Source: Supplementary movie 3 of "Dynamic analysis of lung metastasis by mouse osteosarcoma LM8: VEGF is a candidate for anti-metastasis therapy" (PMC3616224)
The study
The authors compare two mouse osteosarcoma lines with a shared genetic background, the highly metastatic LM8 and its parental line Dunn, at successive steps of lung metastasis, including passage through endothelium.

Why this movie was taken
It is one of a pair of time-lapse recordings, one apparently for each tumour line. Tumour cells were placed on a cultured monolayer of mouse aortic endothelial cells (mAEC). From the file order this one is probably Dunn, but no label in the frames confirms it and it could be LM8. The tumour cells had been labelled with a red CellTracker dye, but the frames supplied are greyscale, phase-contrast-type images with no visible colour channel. Single panel, inverted microscope. The text gives the recording period as 1 to 6 h after adding tumour cells; frame interval and scale are not stated, and no clock or scale bar is printed.

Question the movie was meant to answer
How do the added tumour cells and the endothelial cells behave over these hours, in shape, contact between the two cell types, and endothelial cell division?

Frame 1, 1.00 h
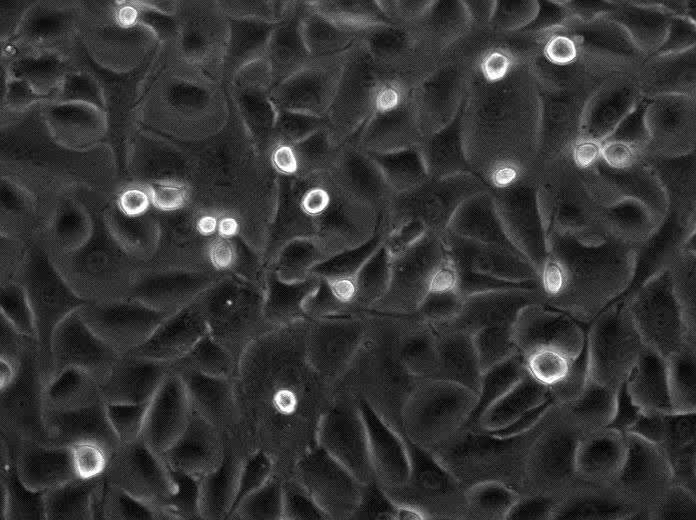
The endothelial cells form a nearly continuous sheet, the barrier that a circulating tumour cell must attach to and cross to seed the lung. In a vessel, such cells adhere to one another through junctions built on VE-cadherin, and a tumour cell crosses by first gripping the surface through adhesion molecules, then working between or through the endothelial cells to reach the matrix beneath. This experiment probes that step by asking whether added osteosarcoma cells stay round on top, spread or insert, and whether the endothelium yields, holds, or keeps dividing.

At 1 h the monolayer is intact: broad polygonal and spindle-shaped cells abut with no large gaps. About twenty compact cells refract strongly because they are tall and round, so most are probably tumour cells that have settled but not spread. A few look further along or different in kind: one in the centre tapers into thin processes along neighbouring cells, and some are dimmer and oval, perhaps starting to flatten.

Rounding alone does not identify tumour cells, because dividing endothelial cells also round up. The two close pairs of similar-sized round cells could be fresh daughters or tumour cells that landed together; without the dye signal, only their later behaviour can help decide.

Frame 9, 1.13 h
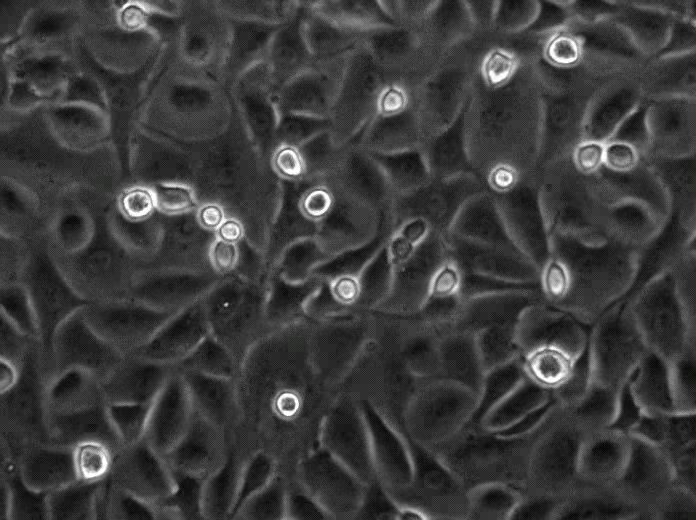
Over these eight minutes the added cells settle and adjust their contacts but do not enter the sheet. Nearly all stay round and keep their places over the same endothelial cells, which suggests they are already attached. The clearest movement is in the small, close pair: the two cells pivot around each other, mostly in the first minute or so, and end in a row with the oval cell beside them. Such early pivoting fits weak grip on the endothelium, with the cells probably held more firmly to each other.

The sheet keeps its borders, with no new gap. Within it, a low-contrast, two-lobed body near the centre now stands out; it was faintly present before, and sharper focus probably reveals it. It could be two endothelial daughters respreading or tumour cells lying low in the layer.

That refocusing also explains most of the apparent dimming and sharper outlines, so neither is evidence of spreading.

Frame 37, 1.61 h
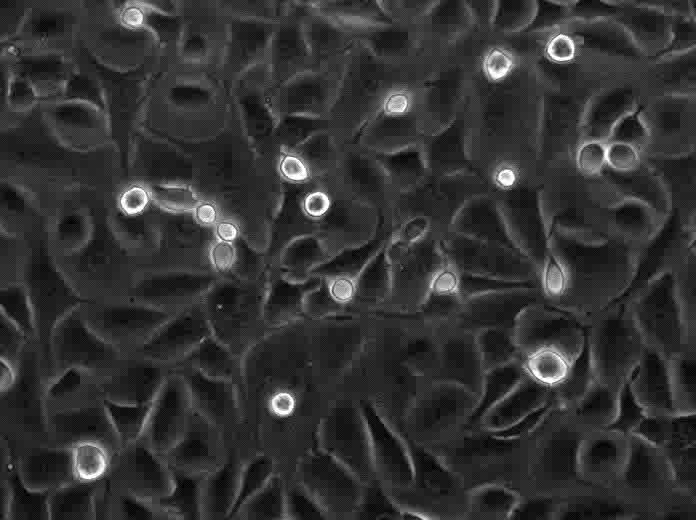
A few added cells begin to trade a round shape for firmer, broader contact with the endothelium over this half hour, while most stay round on top. The clearest is the oval cell in the left-hand chain, which gradually lengthens and loses contrast while its round neighbours barely change; that selectivity favours real flattening over focus alone. The cell above centre becomes more oval, and one left of it tapers at one end. Probably integrin-based adhesions and actin-driven protrusion are overcoming the cortical tension that keeps a suspended cell round.

The central two-lobed body also fades, its lower lobe almost merging with the layer. That fits spreading or sinking into the sheet, though a focus change could contribute.

The close pair at right becomes slightly broader and dimmer without separating, which still fits either daughters or paired tumour cells. The endothelium shows no new gap or clear division, so a barrier breach is not evident.

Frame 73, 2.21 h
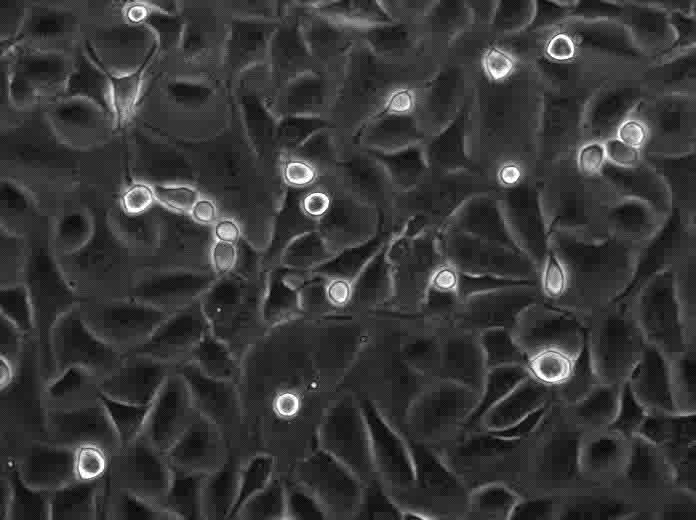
Two cells lying in the layer now pull themselves in and grow taller, while the added round cells mostly hold their places. At upper left, a thin angular cell wedged between broad neighbours starts brightening around 1.9 h and contracts into a compact Y-shaped body. Fine strands still tether its corners, one reaching toward the first cell of the left-hand chain. These look like retraction fibres, left where adhesions persist while the cortex contracts. Next to the right-hand pair, a flat, angular cell rounds up earlier, mainly by 1.8 h, and is a refractile sphere by now.

Both are probably endothelial cells entering mitosis, but neither has divided. Simple retraction, or tumour cells that had already flattened, remain possible. Neighbours stay close around them, with no clear open gap.

The central two-lobed body has now lost its upper lobe's distinct outline too, supporting spreading or incorporation. The oval chain cell is no longer lengthening, so its flattening has stalled.

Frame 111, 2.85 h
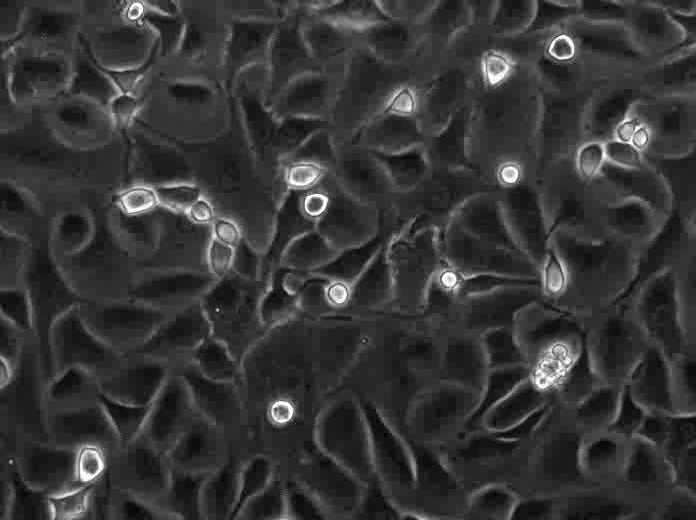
The culture now shows both cell division and probable cell death. The sphere beside the right-hand pair becomes indented around 2.53 h and is two smaller round cells by 2.63 h. This supports the mitosis suggested earlier, about 45 minutes after rounding, as an actomyosin ring would pinch the cell in two. The Y-shaped cell also narrows at its waist into two tethered lobes, probably dividing while still anchored. Both arose from flat cells within the layer, so endothelial identity is likely but unproven without the dye.

The large refractile cell at lower right takes another path: by 2.43 h it erupts into blebs, then stays a knobbly cluster without separating into daughters. That favours apoptosis, in which uncontrolled cortical contraction drives blebbing. A round cell right of centre shrinks with small surface bumps and may also be dying.

Several added cells, including the first in the left-hand chain, become longer or angular, extending the slow spreading. None clearly enters the sheet, which shows no open gap.

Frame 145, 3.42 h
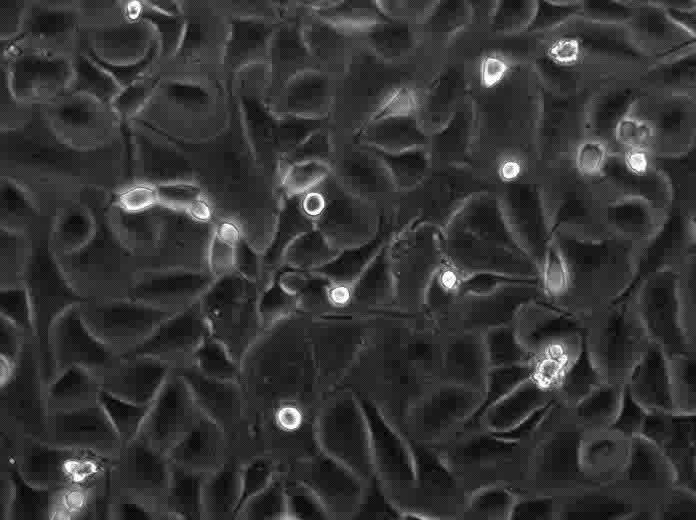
Abrupt blebbing, probably the start of cell death, spreads among the tall cells while a third cell of the sheet divides. Just below the lower-left round cell, a flat cell in the layer rounds up from about 2.85 h, lengthens by 3.2 h, furrows near 3.3 h and is two round daughters by 3.37 h. Its flat origin makes it probably endothelial. The earlier daughters by the right-hand pair lose contrast and the Y-shaped cell's lobes flatten, supporting post-mitotic respreading.

The large cell at lower left stays smooth until 2.97 h, blebs by 3.04 h, then collapses into a ragged cluster with fragments around it. A refractile cell at upper right begins blebbing between 3.37 and 3.42 h. In other cells, caspase-cleaved ROCK1 drives forceful contraction and blebbing in apoptosis (PMC8087448), so apoptosis is likely but unproven; poor anchorage, dye or light stress are all possible causes. One member of the right-hand pair, spread and angular until about 3.1 h, contracts into a small, bumpy sphere by 3.24 h, which fits early death better than mitosis.

The tapered cell left of centre, above a smooth round neighbour, flattens gradually from about 2.9 h, so its spreading is probably real, although a late focus shift exaggerates the dimming. No gap opens in the endothelium.

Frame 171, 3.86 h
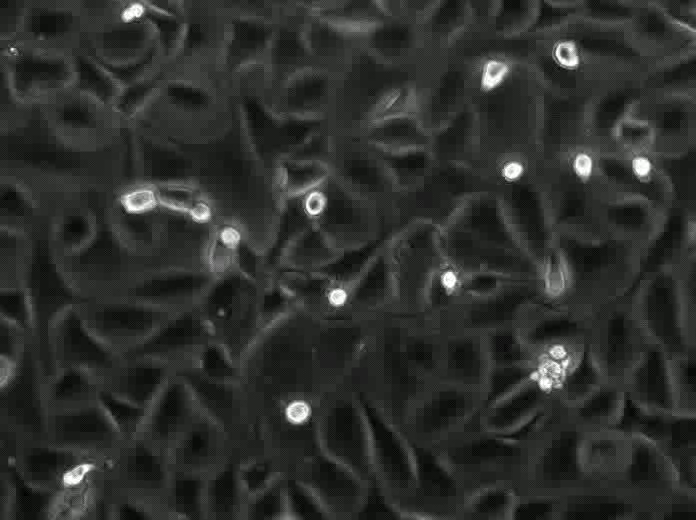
The added cells now diverge in how their cortex behaves, and blebbing alone no longer looks like a reliable sign of death. The refractile cell at upper right stays knobbly until 3.71 h, then has a smooth outline by 3.79 h, so its actin cortex has probably re-formed under the blebs. That weakens my earlier apoptosis reading for this cell, although late death could also leave a smooth body. The lower-right cluster keeps its separate round knobs, which still favours apoptosis.

The second member of the right-hand pair contracts abruptly between 3.58 and 3.64 h. Focus softens then, but the cell itself becomes narrower. Its partner, bright since 3.24 h, has not divided; their similar behaviour suggests shared detachment or stress, with mitosis still possible.

The small cell at the upper-left edge becomes two-lobed by 3.79 h, through either division or a large bleb. The lower-centre round cell shifts slightly, fitting weak attachment. The endothelium shows no gap.

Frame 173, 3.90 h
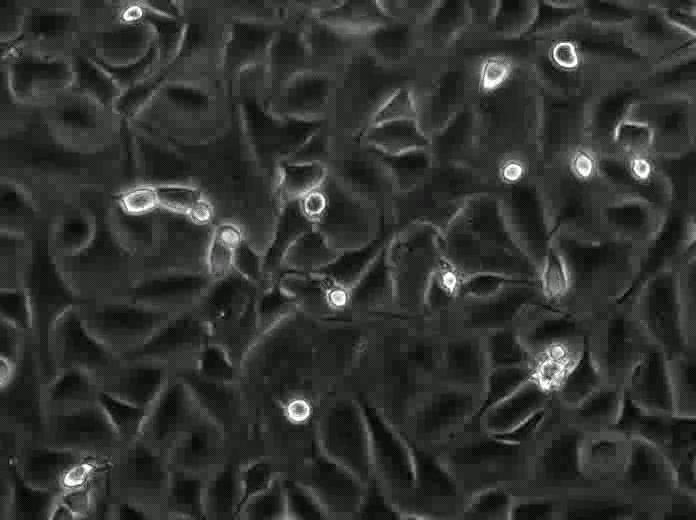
The culture is essentially unchanged over these two to three minutes. Nearly every outline sharpens at once, too fast and too uniformly for cell behaviour, so this is a return to focus. It does show that two added cells have really spread. Above centre, the tapered cell is now a thin, low-contrast triangle with crisp borders against the flat cell below it, where only a faint streak was visible. Left of centre, the other tapered cell lies as a broad, angular sheet against its smooth round neighbour. Both were compact, refractile bodies at 1 h, so they are probably tumour cells that have spread, although the dye would be needed to prove it and their depth in the layer is unknown.

Both right-hand pair members remain compact in focus, so their contraction was real. The lower-right cluster keeps its knobs, still favouring apoptosis.

The two daughters below the lower-left cell are flat and dark again, fitting respreading after division. The small upper-left cell now reads as one oval body, so my suggestion of division there is weakened; a retracted bleb or blur is likelier. The endothelial borders stay continuous, with no clear gap beneath or beside the round cells.

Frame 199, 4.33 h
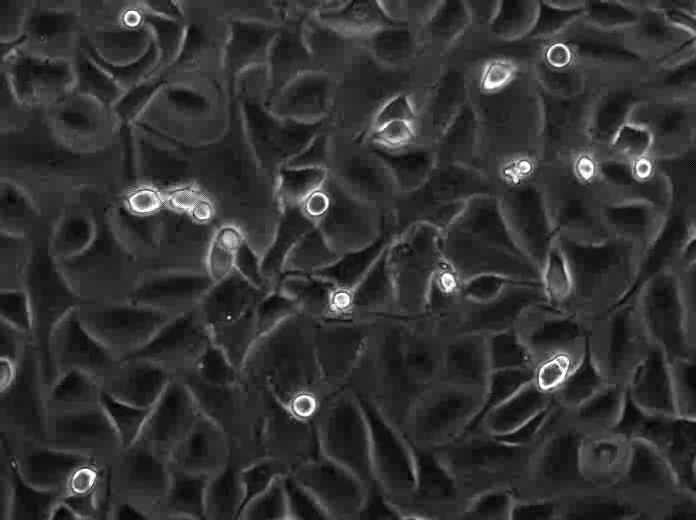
Violent surface contraction is ending in some cells while it starts in others. The lower-right cluster loses its knobs from about 4.05 h and by 4.27 h is a smooth oval body with one lobe; the ragged lower-left cell smooths too, and the upper-right cell becomes a sphere. Either a working cortex has re-formed, or dying cells are rounding off as their membranes leak (secondary necrosis). None respreads, so recovery is unproven, but the knobs I took as lasting fragments in the lower-right cell were not permanent.

The small round cell high and right of centre, smooth since the start, erupts into uneven blebs between 4.15 and 4.22 h. That fits apoptosis, but blebbing has now reversed in three other cells, so it is not proof.

Above centre, the flat cell just below the thin triangular one thickens steadily from 4.05 h. It has lain flat in the layer since the start, so it is probably endothelial and is either rounding for mitosis or losing adhesion. The triangular cell stays thin. By 4.33 h the middle chain cell also thickens, and there an added cell is giving up its spread shape. The endothelium still shows no clear gap.

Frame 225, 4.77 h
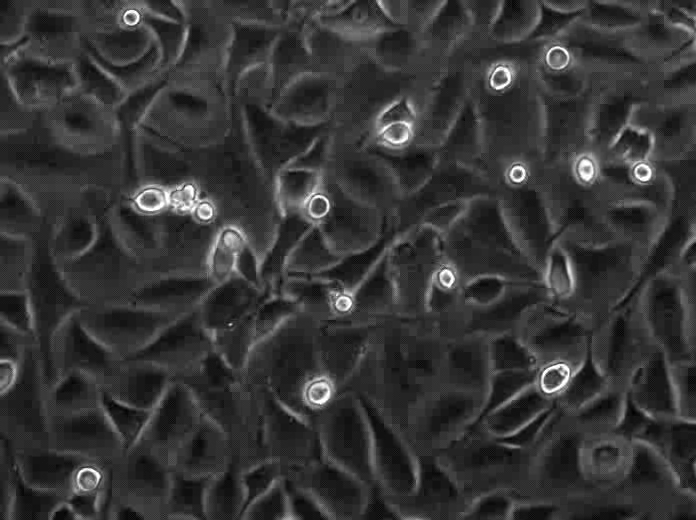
Blebbing now starts in one cell as another's ends, while the endothelium stays closed. The middle chain cell, still a broad oval at 4.33 h, erupts into blebs by 4.40 h and keeps reshaping them through 4.77 h. Its earlier thickening was therefore more likely the start of contraction than mitotic rounding. Cortical myosin is probably tearing membrane off the actin layer; apoptosis is plausible but unproven.

The small cell right of centre does the reverse: its lobes merge to two by 4.48 h, and by 4.77 h it is a smooth sphere. Its outburst therefore did not end in lasting fragments, though a dying cell could also round off this way. The flat cell above centre goes on rounding, without a furrow, so mitosis or simple retraction both remain open.

The tapered cell at upper right pulls in its point around 4.55 h, so loss of spreading continues. The lower-centre cell drifts steadily by more than half its own diameter, either crawling or weakly held. No added cell visibly crosses the sheet, and no new endothelial division is completed.

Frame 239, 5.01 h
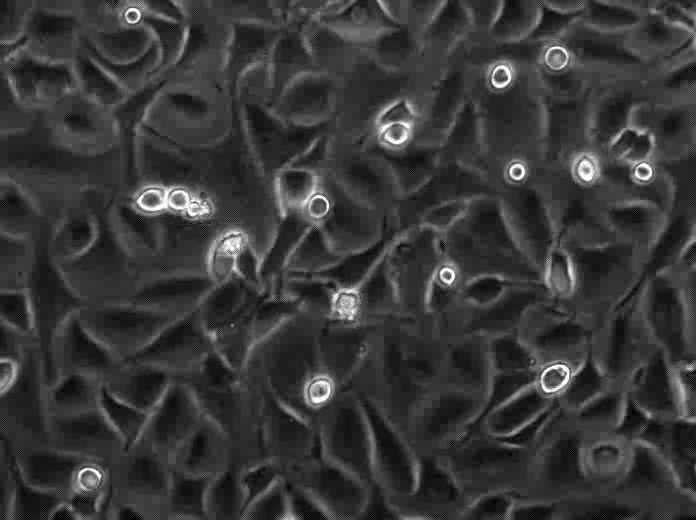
Violent surface contraction now starts in three cells within about five minutes, just as it ends in another. The middle chain cell pulls in its blebs by 4.86 h and is a smooth sphere by 4.92 h, under half an hour after they were first seen. It stays strongly refractile, which argues against membrane leakage so far, so a re-formed cortex is likelier. Its small neighbour in the chain stays round until 4.92 h, then blebs by 4.97 h. The round cell near the centre withdraws a few blebs on one side by 4.89 h, then erupts all over into a broad, knobbly mass by 4.97 h.

By 5.01 h the chain's fourth cell, a small round body since the start, turns bright and rough as well. The oval, low-contrast cell it has rested against throughout keeps its smooth outline. Only one of two touching cells blebs, so the trigger appears to act cell by cell rather than on everything in contact.

The repeated course, sudden blebbing then a smooth sphere without respreading, still fits apoptosis or shared stress. Surrounding endothelium shows no clear gap.

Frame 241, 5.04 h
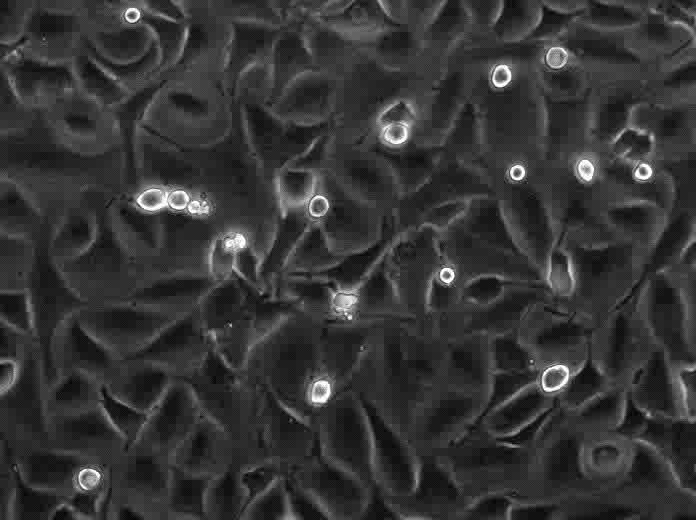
Blebbing becomes uneven in two of the newly contracting cells. The cell near the centre had knobs all over; it now has a broader, smoother body on one side, with small blebs gathered mainly on the other. Its cortex has probably re-formed in places while membrane still detaches elsewhere, though packing of blebs before apoptotic fragmentation could look similar.

The fourth chain cell condenses into two or three rounded lobes, a coarser pattern than the fine roughness a moment ago, as if small blebs are merging or the stronger ones are winning out. The oval cell against it keeps a faint, smooth outline and does not bleb, so contraction remains confined to its round neighbour. The small third chain cell still has separate lobes.

The other round cells look brighter together, which is a focus shift rather than a shared response. The surrounding endothelium shows no clear gap or new division.

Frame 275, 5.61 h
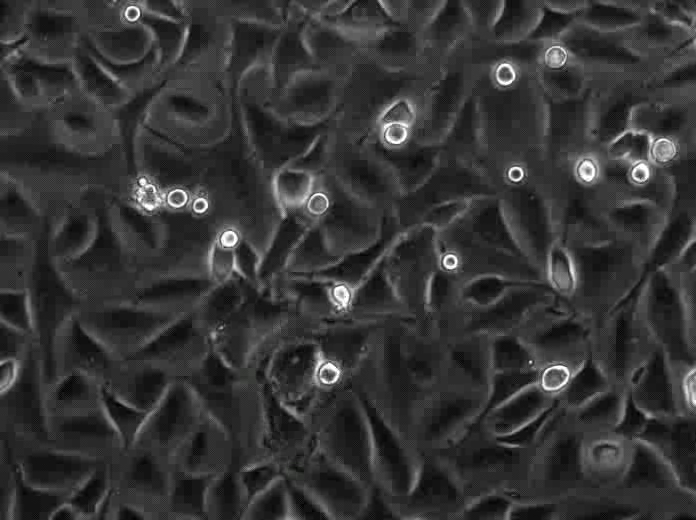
The endothelial sheet now shows its first clear disturbance. Next to the lower-centre round cell, a broad, smooth endothelial area roughens along its lower edge by 5.43 h, and by 5.51 h ragged, granular borders run around it and down between its neighbours. Endothelial edges are probably retracting as junctions or matrix adhesions give way. The round cell shifts by more than half its diameter over the same minutes, but stays tall and refractile, so this isn't evidence of crossing. It could be triggering the change or simply be carried by it; an open gap is not certain.

At the far right margin, a flat cell gathers itself into a large, refractile body between about 5.1 and 5.4 h. It may be an endothelial cell rounding for mitosis or retracting, but it is only partly in view.

Weak attachment becomes obvious: the lower-left cell disappears at 5.31 h, in the very interval in which a similar round cell arrives by the right-hand pair. They are probably the same cell, carried by the medium.

The first chain cell blebs by 5.56 h, as its small neighbour has become a sphere. The fourth chain cell's lobes merge into one sphere by 5.43 h, while the oval cell beside it keeps its outline.

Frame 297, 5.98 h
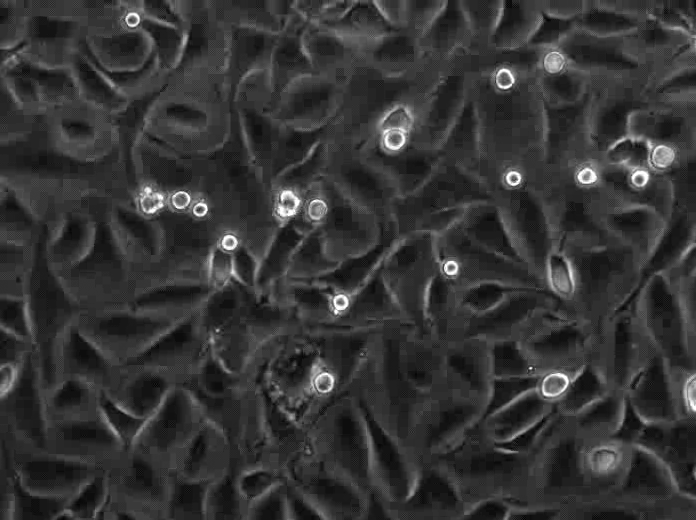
A cell that had spread earlier now gives up its flat shape within minutes. Left of centre, beside a smooth round neighbour, it is still broad and low in contrast at 5.80 h, draws in to a bright-rimmed oval by 5.87 h, and is a small blebbing cluster by 5.92 h. It was a compact, refractile body at 1 h and flattened from about 2.9 h, so it is probably a tumour cell whose spreading, held for over two hours, has failed. This speed suggests a surge of actomyosin contraction with loss of adhesion, as in early apoptosis, though other blebbing cells have smoothed again. No clear hole opens where it lay, so it was probably spread on top of the endothelium rather than forming part of the sheet.

The first chain cell has blebbed for nearly half an hour, still without rounding off, whereas the round cell near the centre is a sphere again with only a knob or two. At lower right, the middle of a broad, flat endothelial cell grows bright and tall from about 5.6 h, perhaps early rounding.

The disturbed endothelial area persists: its border becomes thicker and more granular without widening much. That fits local retraction or an injured endothelial cell, but an open gap remains unproven. The round cell beside it shifts slightly back and stays tall. No added cell has clearly crossed.

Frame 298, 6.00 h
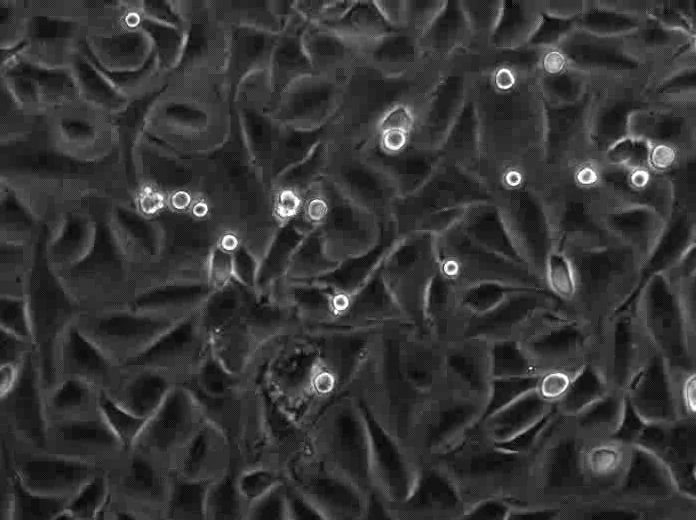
The culture does not visibly change over this last minute or so, and the final image is almost a copy of the one before. Even the first chain cell and the cluster left of centre keep the same knobs, so nothing can be said about whether their blebbing has stopped.

The recording therefore ends with most added cells still tall and refractile on the endothelium, and with early spreading often lost to contraction. That fits adhesion too weak to hold a spread shape against cortical tension, with apoptosis or imaging stress probably contributing in some cells. The thin triangular cell above centre is an exception and is still flat. The endothelium remains largely continuous, apart from the granular, disturbed area beside the lower-centre round cell, where neither an open gap nor tumour-cell entry is established. Without the dye or a view in depth, cells that flattened into the layer cannot be identified with certainty, so crossing by some of them is not excluded.

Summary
The endothelial sheet acts as a barrier held by cell–cell junctions and matrix adhesion. An added tumour cell must grip it strongly enough for protrusion to overcome its own cortical tension. At 1 h most probable tumour cells sat round and refractile on a nearly continuous sheet. From about 1.5 to 3.9 h several became oval or angular, and two flattened clearly: a tapered cell above centre, which stayed thin to the end, and another left of centre. Three flat cells within the layer rounded up and divided, by 2.63 h, about 2.7 h (probable) and 3.37 h; all are likely endothelial.

From 2.43 h, individual cells blebbed abruptly at different times, at least ten of about twenty. Eight of these later became smooth or nearly so without respreading, so I no longer take blebbing alone as proof of apoptosis. By 6 h much of the early spreading had reversed; the flattened cell left of centre collapsed near 5.87 h. The sheet stayed largely closed, but from 5.43 h an area beside the lower-centre round cell became ragged and granular. No crossing was clearly seen.

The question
The movie answers the question partly. Added cells attached, some spread (2.85 and 3.90 h), but many contracted again, leaving mainly compact, tall cells (5.04 and 6.00 h). Contact with the endothelium was persistent for many but sometimes weak, as cells drifted and one left its place at 5.31 h. At least three probable endothelial divisions finished by 3.4 h. No later one was completed in view, although flat cells rounded above centre from 4.05 h and at the right margin after 5 h. The sheet stayed nearly continuous until the local disturbance still visible at 6.00 h, where neither a gap nor tumour-cell entry is established. Without dye or depth, cell identity and crossing stay uncertain. The tumour line is unconfirmed, and one movie cannot compare Dunn with LM8.

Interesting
1. Blebbing cells often became smooth spheres, such as the middle chain cell by 4.92 h. I am confident of the shape change, but not whether the cortex recovered or the cells were dying. The upper-right one later faded from a bright-rimmed sphere to an even, pale disc without enlarging, which may mean a leaking membrane or a focus change. Annexin V, a membrane-impermeant DNA dye and a caspase reporter would help separate these; ROCK inhibition would test the role of contraction.

2. Spreading reversed in several cells across the culture. The clearest case, left of centre, stayed spread for over two hours and then collapsed within minutes. This could reflect weak adhesion, death, or dye and light stress. The reversal is clear; its cause is not. Test undyed cells, reduced light and tumour cells alone on matrix, and image focal adhesions.

3. One endothelial area became granular beside a round cell from 5.43 h (clear at 6.00 h). The change is clear, but the round cell's role is a guess: it may have triggered injury or junction loss, or simply lain nearby. Labelled VE-cadherin, a viability dye, confocal depth imaging and endothelium-only controls would test this.

